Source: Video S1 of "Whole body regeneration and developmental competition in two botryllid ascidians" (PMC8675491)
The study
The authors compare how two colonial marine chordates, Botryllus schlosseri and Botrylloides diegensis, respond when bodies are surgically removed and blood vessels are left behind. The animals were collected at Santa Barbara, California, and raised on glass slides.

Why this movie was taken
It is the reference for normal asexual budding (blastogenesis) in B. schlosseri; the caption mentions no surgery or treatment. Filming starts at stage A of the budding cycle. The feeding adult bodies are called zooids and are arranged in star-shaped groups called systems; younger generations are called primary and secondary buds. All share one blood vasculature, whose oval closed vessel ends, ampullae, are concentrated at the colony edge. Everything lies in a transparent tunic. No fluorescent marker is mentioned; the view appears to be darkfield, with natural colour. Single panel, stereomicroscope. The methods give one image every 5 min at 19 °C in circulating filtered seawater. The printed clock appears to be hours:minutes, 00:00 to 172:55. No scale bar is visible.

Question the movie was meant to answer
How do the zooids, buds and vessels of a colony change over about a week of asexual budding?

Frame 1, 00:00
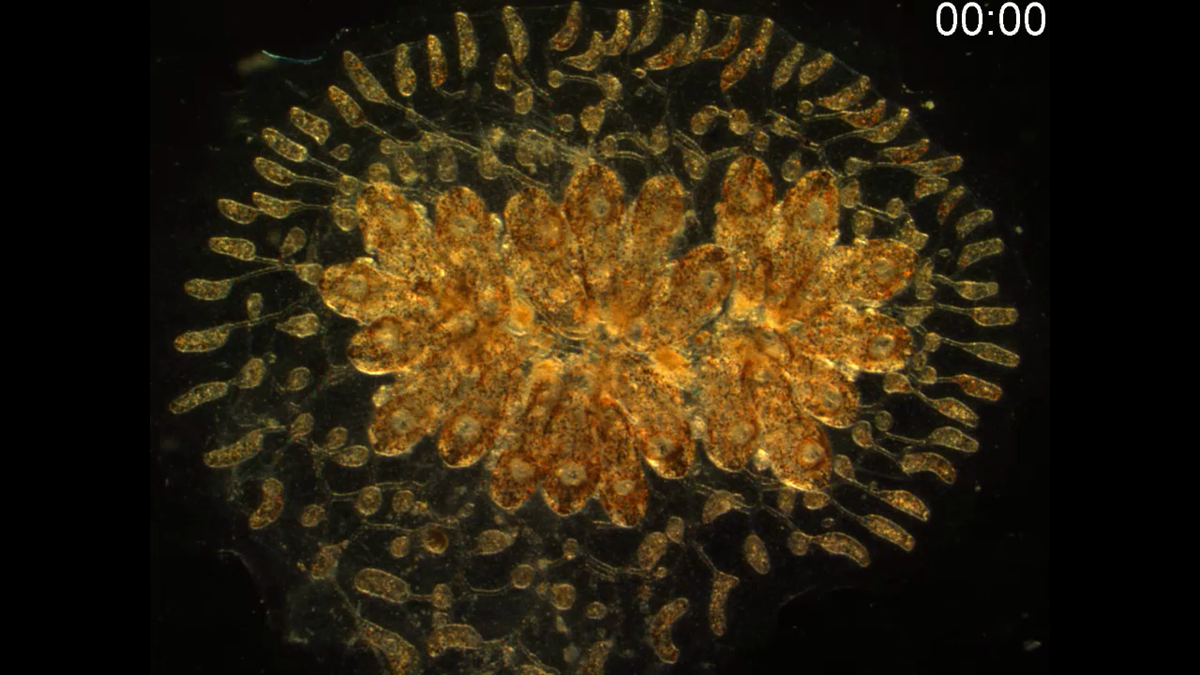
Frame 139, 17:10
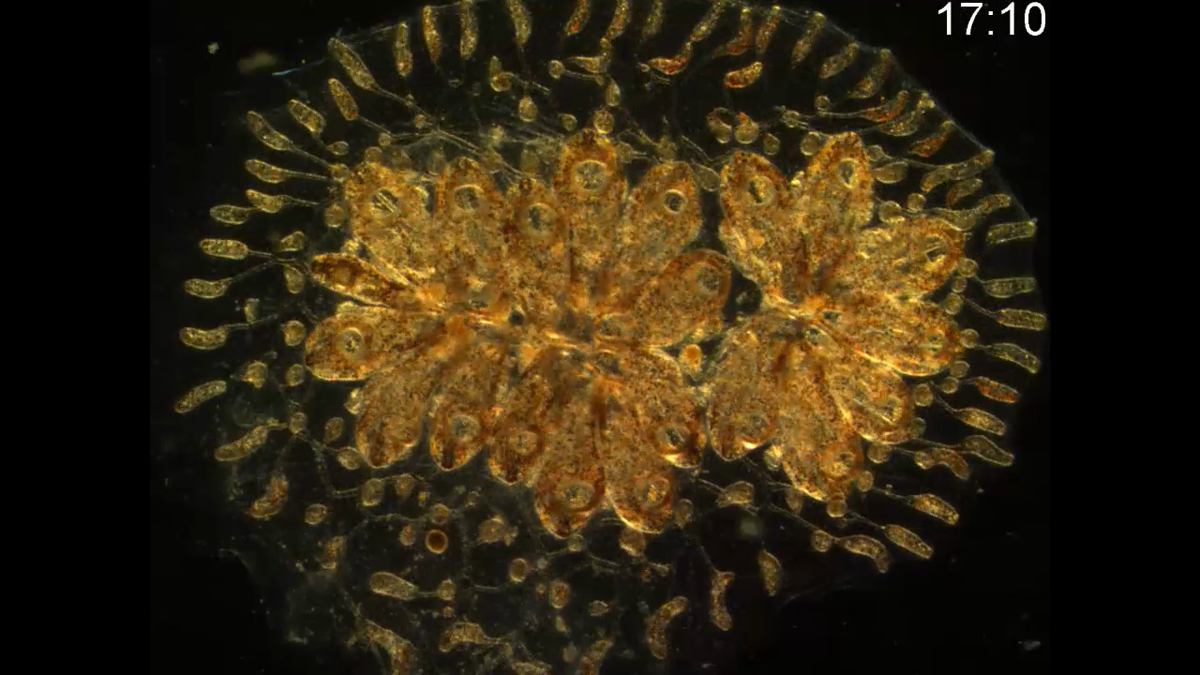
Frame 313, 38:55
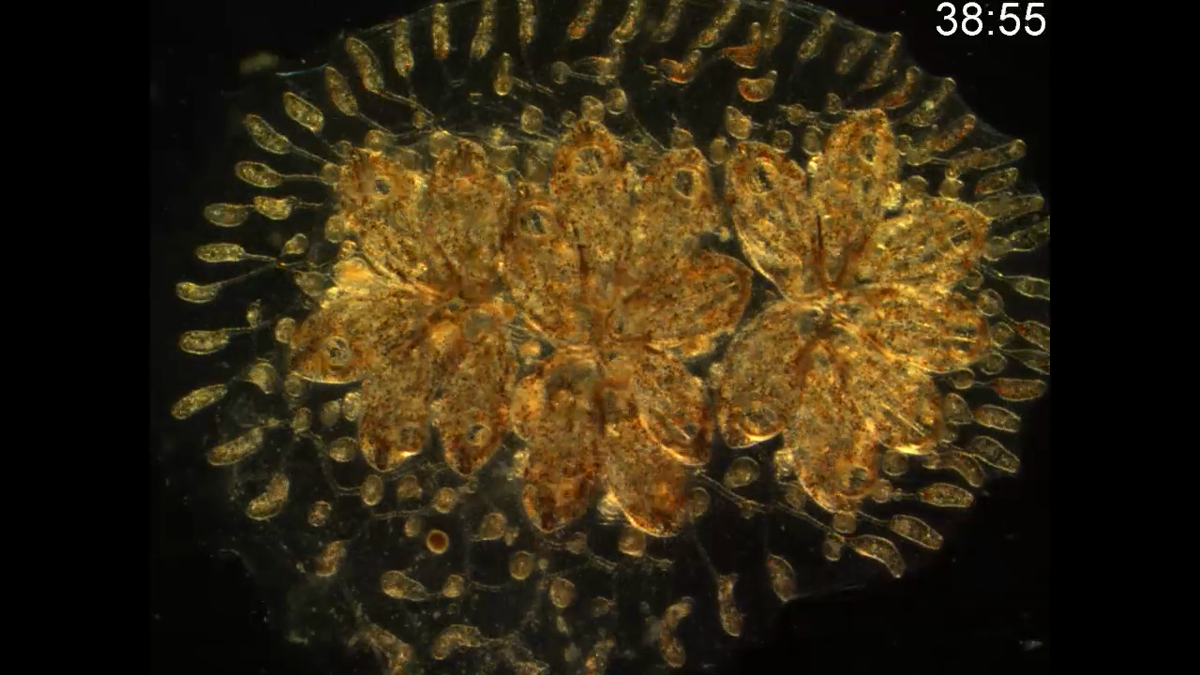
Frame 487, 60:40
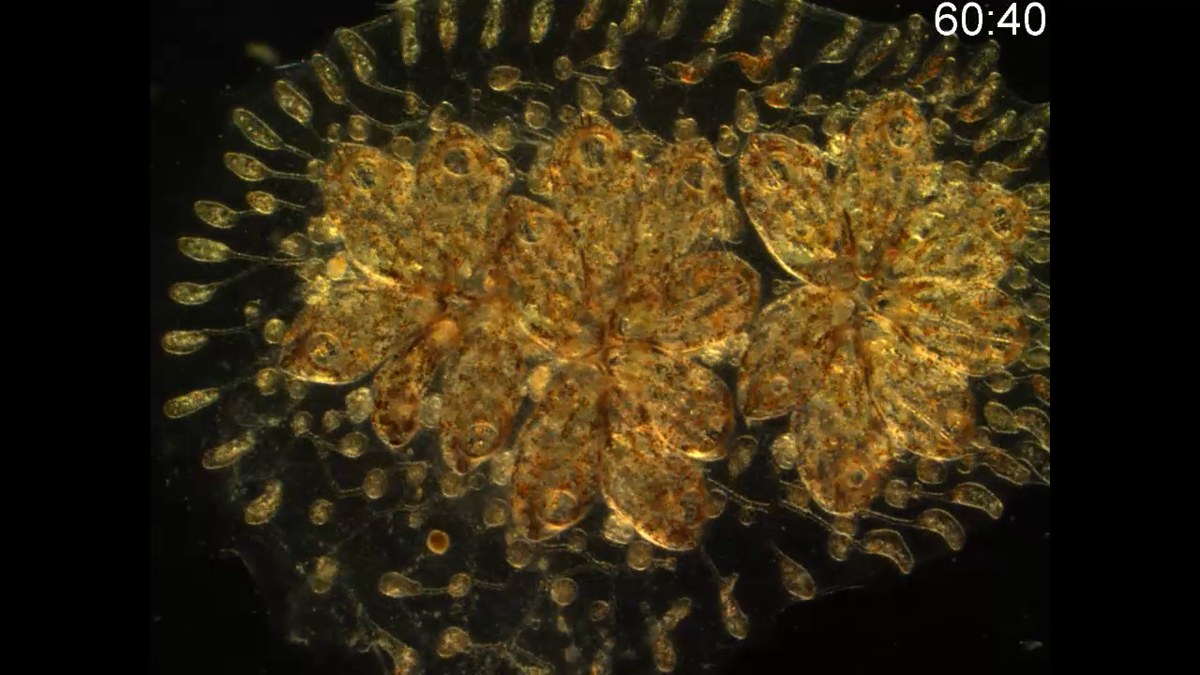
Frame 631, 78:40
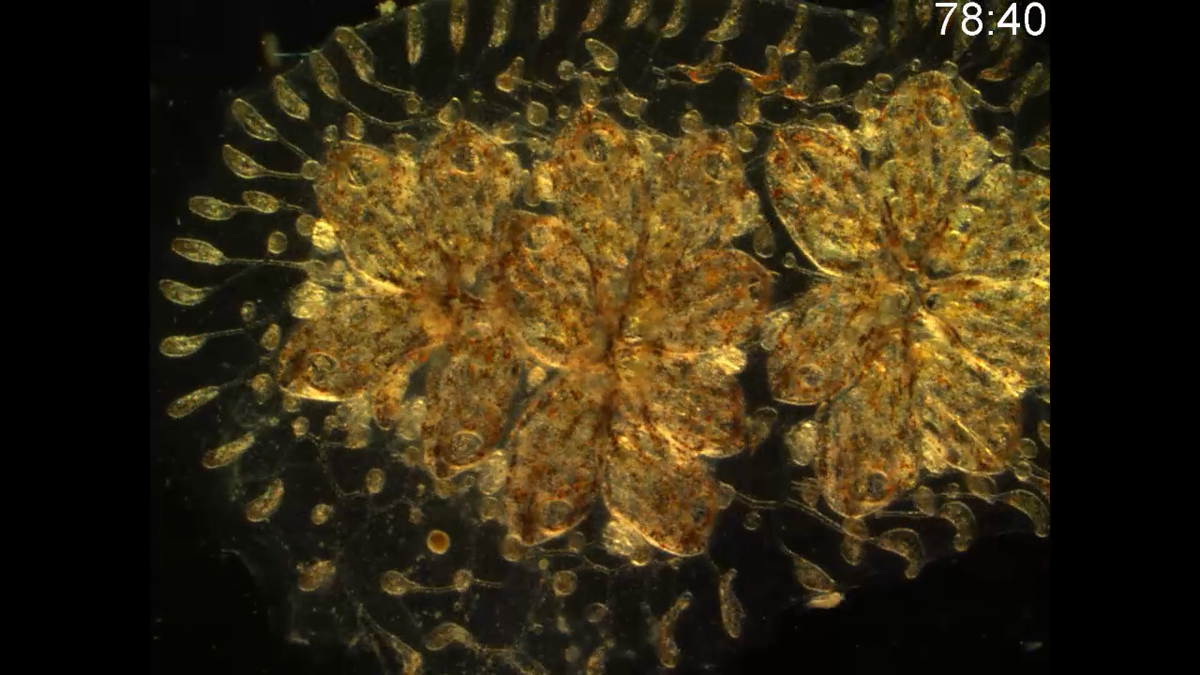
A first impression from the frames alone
A primary bud outlives its parent and becomes a zooid of the next generation. Seen: the knob is on this adult's flank at 00:00, enlarges while the adult thins from about 58 h and dwindles to a wisp by about 92 h, and then matures with its sister buds to form a zooid in the outer rosette by 172:55. Known: buds share the colony's vessels. Inference: from about day 3 a bud can live on the shared circulation and keep the colony's developmental timing without its own adult. The background does not describe this, and it bears on a study about what vessels can support. Parentage is judged from contact with the flank only.

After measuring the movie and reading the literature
A bud matures after its probable parent dies
In an unoperated sea-squirt colony one adult withered about four days before the normal change-over, yet the bud on its side became a new body alongside its neighbours, while the buds of two adults lost earlier apparently did not.

What is not shown comes first: no blood flow or stalk into the bud can be resolved, so its supply is untested, and the test of attachment gave mixed results.

What is seen is clear. Three of 21 adults in this unoperated colony were lost days before the general takeover. For one of the three, a pale bud on its flank at 00:00 can be followed to an outer-rosette zooid at 172:55. That adult looks full at 53:55, is a thin dark body at 59-64 h and a wisp by 92 h, whereas general regression starts near 154-158 h. The bud rises from about 650 px2 at 57 h to 9330 at 173 h; two neighbouring buds on living adults end at about 9850 and 10010 (hand-read). Siphon and pigment appear in the same frames as in its neighbours. Just after the collapse, however, it grew more slowly than one of the two comparison buds, though it was then partly hidden.

The other two early-lost adults, gone by about 40 h, apparently left no zooid: one bead visibly shrank and vanished, the other is poorly resolved. So orphaned buds survived in 1 of 3 cases. Age at loss may matter, but three adults cannot show it.

Parentage is probable, about 80%. For it: flank contact, a dark gap to the surviving neighbour from about 19 to 64 h, the flank side drawn in Fig. S1, and an 11 px shift toward the collapsing adult while the neighbour moved differently. Against it: adult 4 and its bud also shifted 10-12 px into the emptied space, so infilling is possible; after 68:55 the bud moved with the neighbour's edge; some adults carry buds on both flanks.

None of the three other movies opened contains this situation. Video S4 shows a surgically isolated bud growing without adults; Video S3, vessels alone, makes no body.

The source paper already shows by surgery that buds can finish without adults if joined to enough vasculature, with success rising by stage when a primary-bud fragment remains; isolated secondary buds are slower and smaller. The passages read do not mention these early losses. What is left as new is one natural instance among living, feeding sisters. Zooid-only removal, ref. 14 of the source, could not be opened and may be closer. I score it as a new case of a known kind, of modest interest.

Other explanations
(1) The bud belonged to the surviving neighbour, adult 2: about 17%. For: it ends under adult 2's edge, it moved with that edge after 68:55, and adults can bear buds on both flanks. Against: dark gap from about 19 to 64 h and different motion during the collapse.
(2) The final zooid came from another bud: about 3%. Against: the bud is traced in sampled frames, and adult 4's bud is separate and makes its own zooid. From about 125 h to 150 h the two touch and outlines are hard to separate, but two bodies are seen before and after.
(3) The resorbing parent, not the sisters, fed the bud: a contribution is about 35% likely, sole source about 5%. The wisp lasted to about 92 h and the paper finds that resorbed bodies add to developing buds; most growth came after 99 h.
(4) Ampulla, contraction or focus artefact: under 1%. The knob becomes lobed and gains a siphon; the adult's loss is permanent.

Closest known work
Nearest, opened: PMC8675491 (source). Same: B. schlosseri buds can mature on vasculature without the parent zooid. Differs: surgical, all adults removed, mainly secondary buds, changed timing and smaller size for single isolated secondary buds. Left as new: one unoperated instance in which a primary bud of an early-dying adult matured among living sisters.
PMC8882763 (opened by keyword): whole-body regeneration after removal of adults and buds; no single-zooid loss in the passages found. 
PMC9720745 (opened by keyword): says takeover is synchronous in all zooids of a colony; the three early losses here depart from that. 
PMC13635237, PMC4499891 (opened by keyword): peribranchial budding and polarity; nothing on orphan buds in the passages found. 
Ref. 14 of the source (zooids-only ablation) was known only through the source and not opened; it may be closer. Seven searches found no exact match, but older zooid-removal papers are not in the open index.

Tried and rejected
A rule of one bud per adult always on the same flank was tried to settle parentage and dropped: at least one adult seems to carry buds on both flanks. The bud between adults 4 and 5 was first read as adult 4's and reassigned to adult 5. Tracking before the collapse does not identify the parent: over frames 1-409 (0-51 h) the bud moved x -31, adult 2's siphon -60, adult 3's siphon -4 (siphon tracks weak in places). Tracking during the collapse disfavours adult 2, but adult 4 and its bud also shifted 10-12 px into the gap, and after 68:55 the bud moved like adult 2's edge. Early growth lagged one of two comparison buds. Automatic segmentation was not attempted because bud and adult overlap. Blood flow cannot be tested.

